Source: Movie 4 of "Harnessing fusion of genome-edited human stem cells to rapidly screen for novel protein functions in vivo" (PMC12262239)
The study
The authors use polyethylene glycol to fuse human induced pluripotent stem cells carrying different fluorescent tags at their own genes, then film pairs of endocytic or actin-related proteins and organelle markers in the same living cell.

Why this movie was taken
It is the mitochondria part of an organelle screen. Cells expressing AP2-RFP and ArpC3-HaloTag were fused with cells expressing Tom20-GFP. Tom20 marks mitochondria; AP2 is an adaptor protein of clathrin-mediated endocytosis; ArpC3 is a subunit of the Arp2/3 complex, which nucleates branched actin. Top row: Tom20-GFP, AP2-RFP, merge. Bottom row: Tom20-GFP, ArpC3-HaloTag, merge. Single channels are grey; in merges Tom20 is green and the other protein magenta. Whether both rows show the same cell is not stated. The imaging is most likely Hi-Lo TIRF (angled illumination reaching inside the cell) at 1 s per frame. The clock runs from 00:00 to 02:00 (min:s); playback 8 frames/s. Scale bar 1 µm. Slideshow icons at lower left are not data.

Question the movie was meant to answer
How are AP2 and ArpC3 signals positioned relative to mitochondria over time, if there is any relation at all?

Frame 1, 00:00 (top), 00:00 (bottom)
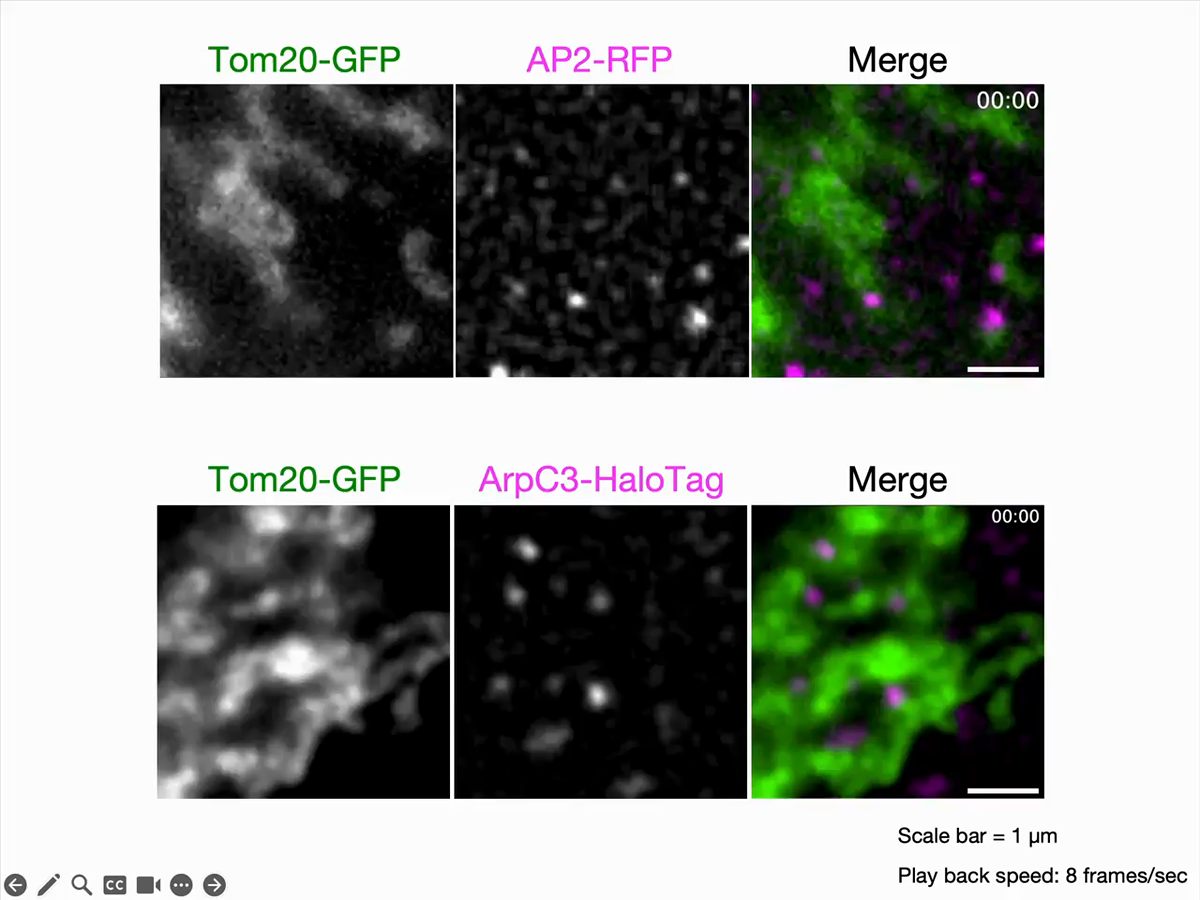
These fused stem cells pool proteins from two parent lines in one cytoplasm, so mitochondria carrying Tom20, an import receptor of the outer membrane, can be watched beside machinery tagged in the other parent. AP2 binds cargo and PIP2 at the plasma membrane and recruits clathrin; in other work such sites usually last from tens of seconds to a couple of minutes. Arp2/3, reported by ArpC3, nucleates branched actin, which in mammalian cells can help late-stage endocytic pits bend inward, but also assembles on endosomes and around mitochondria. The movie therefore tests whether either protein follows mitochondria or merely lies over or under them.

At the start, the mitochondria in the AP2 field are separate tubules and clumps, with one curved organelle standing alone. AP2 forms a few compact puncta, probably clathrin-coated sites on the membrane, mostly in mitochondria-free areas, though some sit against a tubule tip or the curved organelle. In the ArpC3 field the mitochondria form a dense network with looped tubules at its margin. Several ArpC3 spots overlap the network or its gaps, and fainter patches lie outside it. With mitochondria this crowded, chance overlap is expected, and angled illumination can superimpose structures at different depths, so one frame cannot show contact.

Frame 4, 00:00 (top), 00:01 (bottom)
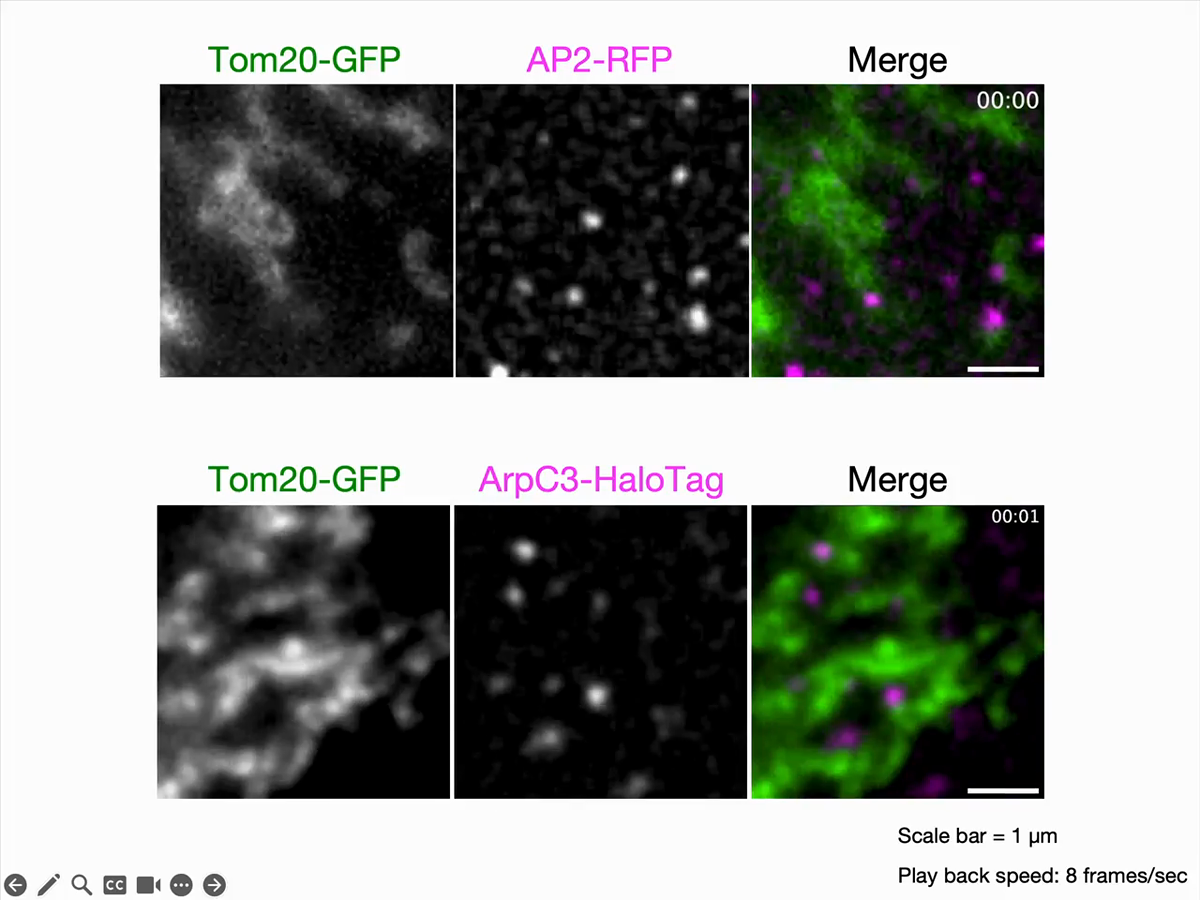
The mitochondrial network is reshaping much faster than most ArpC3 sites move, the first hint that these sites are not riding on the organelles. Within about a second, the bright Tom20 mass at the network's centre gives way to a thinner tubule with a small knob, and the marginal loops become broken and beaded; overall Tom20 signal also falls by about a seventh, so part of the dimming is not local. Motor pulling, membrane fluctuation or tilting out of the illuminated layer could do the rest; one step cannot establish fission. Meanwhile the brightest ArpC3 spot stays put in its gap, as do two spots near the upper network. Another weakens sharply, and an elongated patch becomes more compact, consistent with Arp2/3 turnover or a change in depth.

In the upper field, AP2 puncta appear or brighten, including one at the edge of the large mitochondrial clump, where almost nothing stood a second before. These may be growing coated sites or sites entering the illuminated layer. The single AP2 and Tom20 panels now both show one second while the merge still shows zero, so the proximity is real in projection although the merge does not yet display it.

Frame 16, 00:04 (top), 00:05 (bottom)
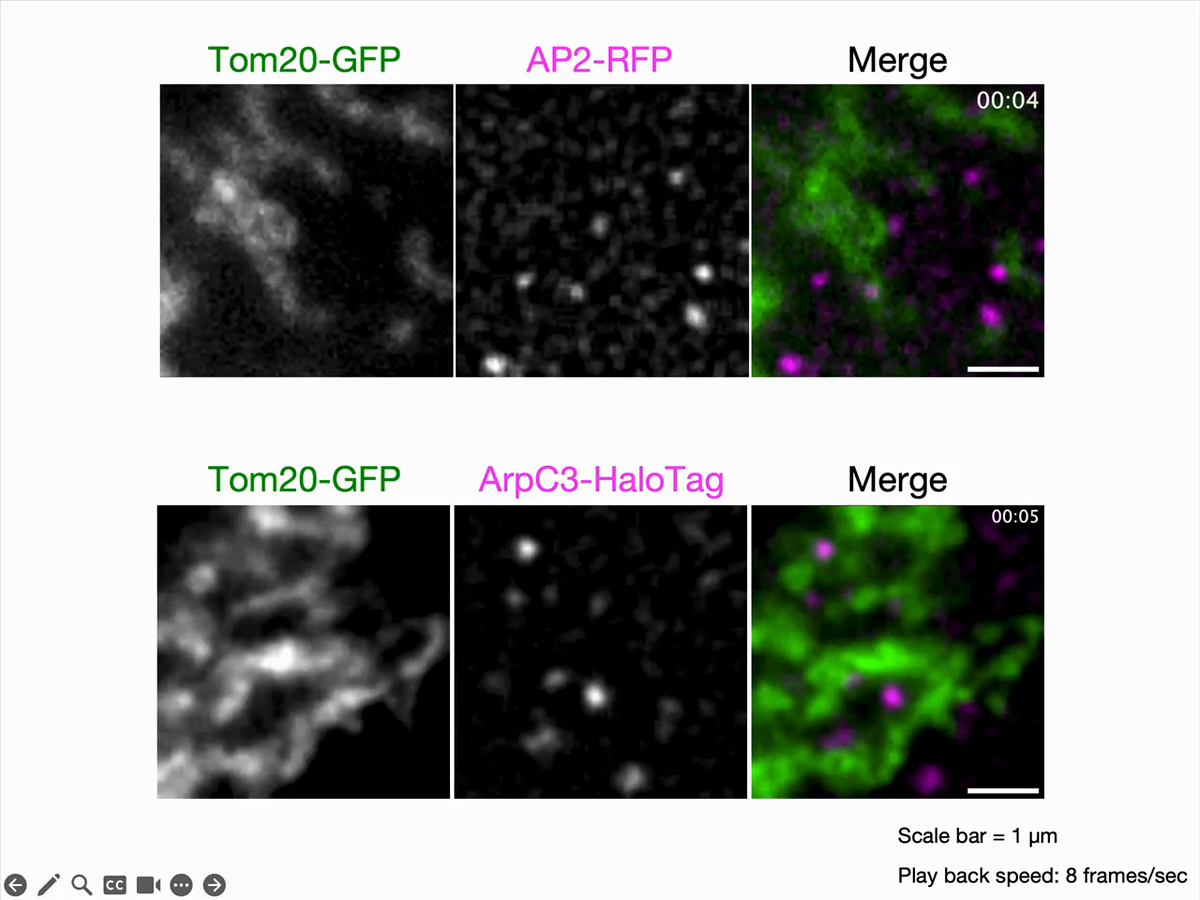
The mitochondria keep remodelling around ArpC3 sites that barely move, strengthening the case that those sites are anchored elsewhere, perhaps at the cell cortex. At the network margin, the beaded fragments give way to a slender, nearly continuous tubule reaching outward. Its return within seconds makes bending or tilting through the illuminated layer, or motor-driven stretching, likelier than fission. Meanwhile the brightest ArpC3 spot holds its place in the gap, and so does the strongest upper one. Its neighbour and the elongated lower patch fade, while a spot outside the network strengthens, so Arp2/3 can gather where no mitochondrion is visible.

The AP2 punctum beside the large clump remains near its edge, though dimmer, and another overlies the clump's trailing tubule. Most other AP2 puncta persist with only small shifts, as expected of membrane-anchored coats. One dims and recovers within seconds, so brief dimming need not mean that a coat has disassembled.

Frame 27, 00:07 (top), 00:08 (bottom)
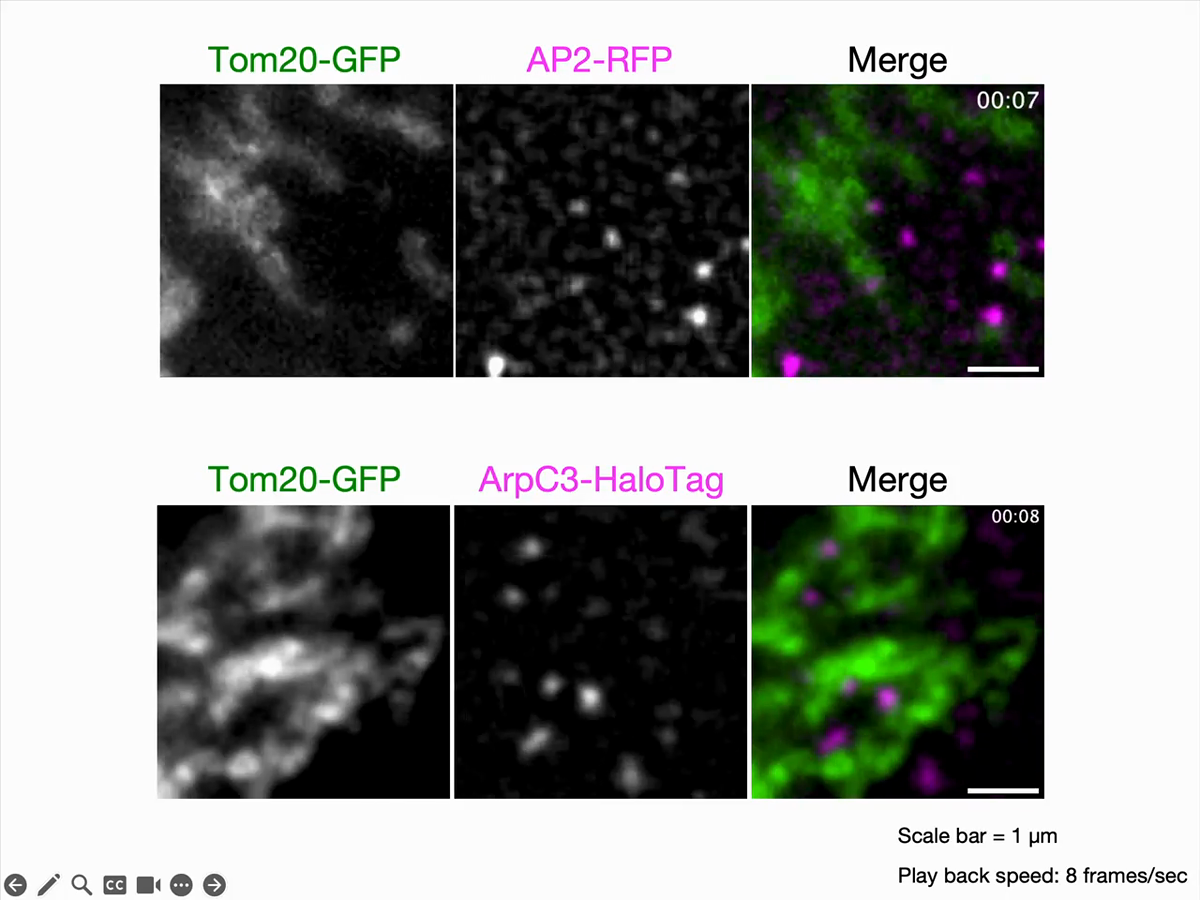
The ArpC3 sites are changing how much Arp2/3 they hold without following the mitochondria. The strongest upper spot fades while its lower neighbour, the small spot beside the central gap and the elongated lower patch strengthen. Opposite changes among nearby sites argue against bleaching or a uniform focus shift and fit local actin assembly and turnover, though small depth changes remain possible. The outer mitochondrial tubule again breaks into beads and reappears as a nearly closed loop within seconds, further weakening a fission reading.

AP2 is more dynamic beside the clump. Its edge punctum brightens, then gives way within about a second to two puncta roughly 0.6 µm apart, one at the clump's edge and the other in mitochondria-free cytoplasm. This could be a split, movement of one AP2 structure, or separate sites appearing; it is not evidence of mitochondrial tethering. Another punctum away from the clump fades, and one in a largely mitochondria-free area brightens markedly, probably by recruiting more AP2, so growth does not require a visible mitochondrial neighbour.

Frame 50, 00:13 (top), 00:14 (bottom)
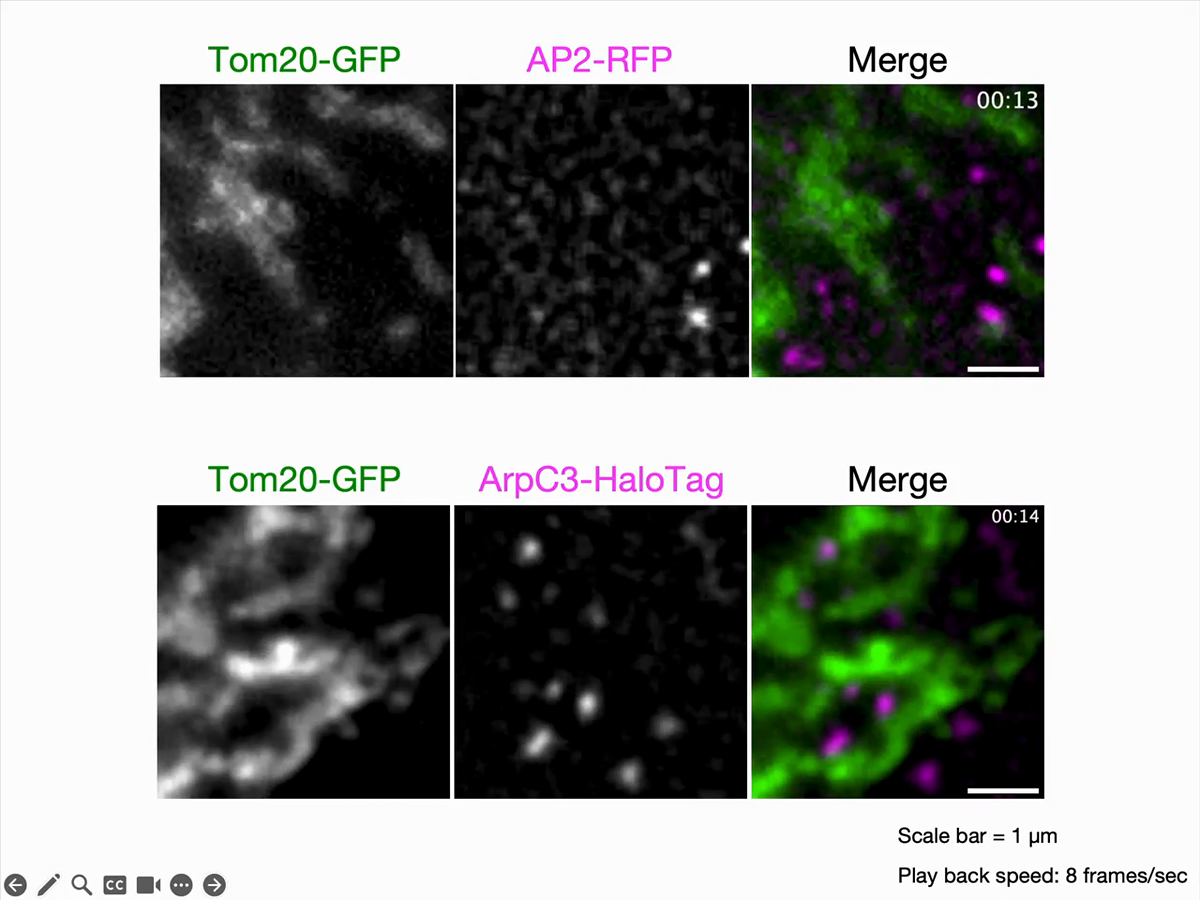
The AP2 sites are diverging: one is being lost while two strong ones, one against the lone curved mitochondrion and one beside a small round mitochondrial profile nearby, hold steady. The site that brightened earlier stays strong until about 00:10, then dims and spreads over several seconds and is gone in the last AP2 image. This gradual loss fits coat disassembly or inward movement, though no vesicle is seen leaving. Beside the clump, the cytoplasmic punctum disappears within a second while the edge one lingers a few seconds more, so the pair does not look like two stable sites from a split. In the last second several weaker puncta also dim together, while the two strong ones stay; the AP2 panel shows this a second before the merge does. So many sites dimming at once fits a small depth or signal change better than every coat disassembling.

Mitochondria in the ArpC3 field gather into a bright lump, then draw out into a tubule within about a second, opening the gap below. ArpC3 sites there stay nearly in place. The upper spot and lower patch strengthen, and new sites build in a network gap and just outside the margin, again suggesting local Arp2/3 recruitment without mitochondrial transport.

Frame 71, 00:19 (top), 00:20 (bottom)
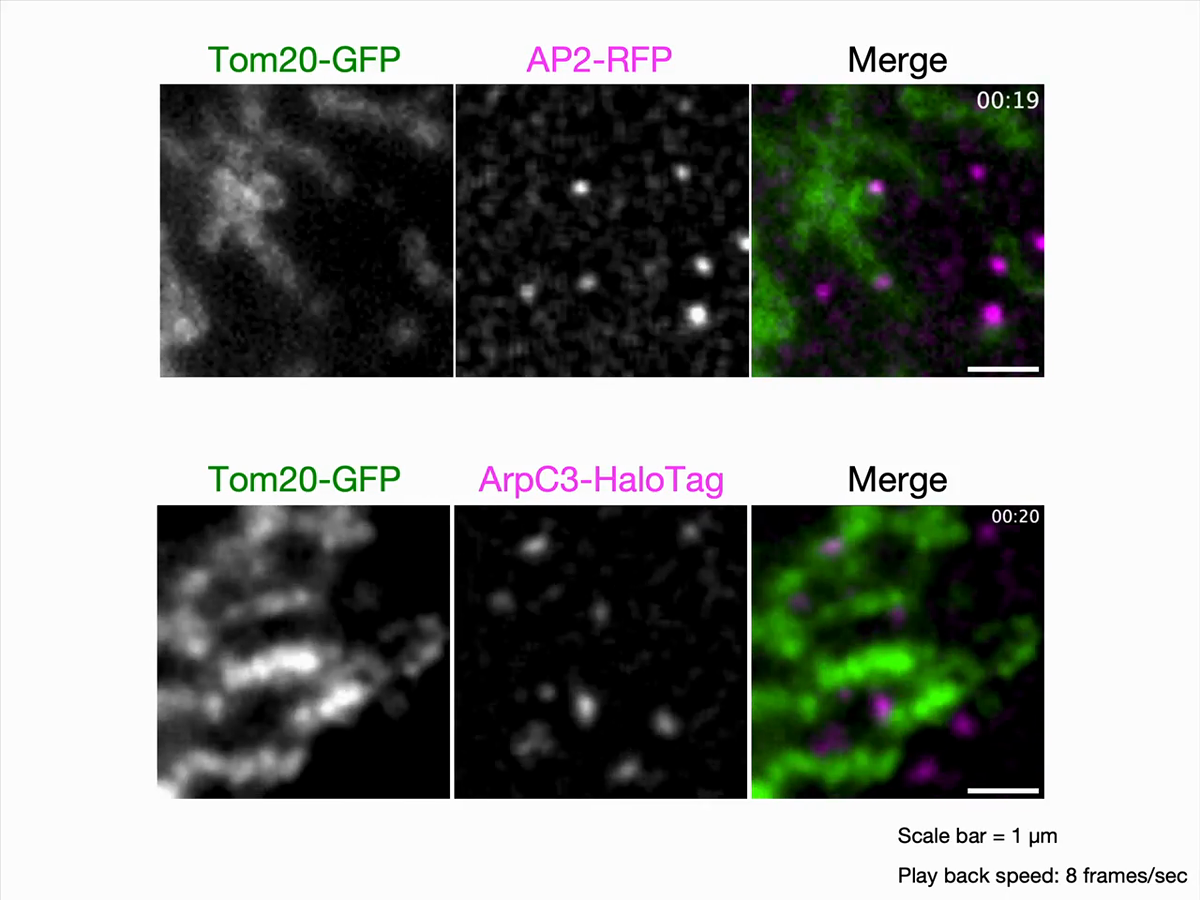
AP2 rebuilds at the edge of the mitochondrial clump, beside a looped tubule and close to where the earlier edge punctum was lost. Only a faint signal stands there at 00:16 and 00:17; it brightens within a second at 00:18 and strengthens through 00:19, probably as a coat growing on the overlying membrane or entering the illuminated layer. Of the puncta that dimmed together around 00:14, some return at nearly the same positions within two seconds, so their coats had probably not disassembled, whereas the site that had been spreading does not come back. The brightest site, against the lone curved mitochondrion, stays strong while the Tom20 signal beside it fades, so AP2 does not need that neighbour to remain visible.

The lower ArpC3 patch stays compact until about 00:18, then dims and becomes patchy within two seconds, consistent with Arp2/3 leaving a branched actin network as it is dismantled. Its neighbour stays bright, arguing against a general focus change. Around the same time the mitochondrial loop enclosing both opens. The surviving site lies nearer that opening, so the overlapping timing does not establish a causal link.

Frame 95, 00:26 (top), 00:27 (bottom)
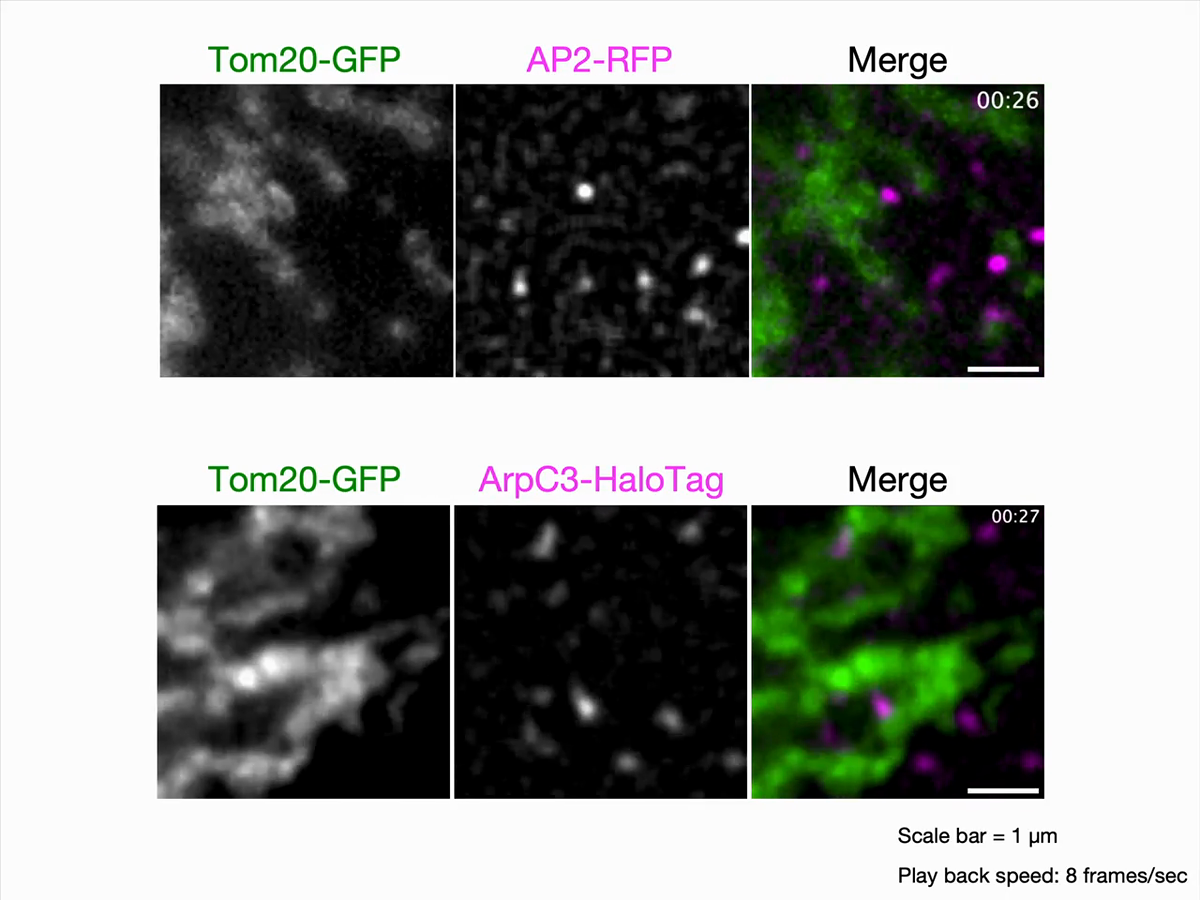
The mitochondria rejoin visually around an Arp2/3 site that does not move, again arguing that this site is anchored elsewhere. By about 00:23 two bright tubules have drawn together into a broad mass and the lower loop has closed, though overlap can mimic fusion. The brightest ArpC3 spot stays in the gap, only stretching slightly. The lower patch keeps its reduced level, less than half its earlier signal, after the loop closes, further undermining a link between loop opening and Arp2/3 loss. The upper spot elongates, and another gathers beyond the mitochondrial margin from about 00:25.

The AP2 site at the clump's edge flickers but ends brighter, consistent with a surviving coat that is still recruiting adaptor. It steps about 0.15 µm away from the clump at 00:26 and is back a second later, so a bright site can jitter relative to the mitochondrion. A punctum strengthens in mitochondria-free cytoplasm. The strong site beside the small round mitochondrial profile dims, recovers and dims again, so its disassembly is unproven, while the one against the curved mitochondrion stays bright.

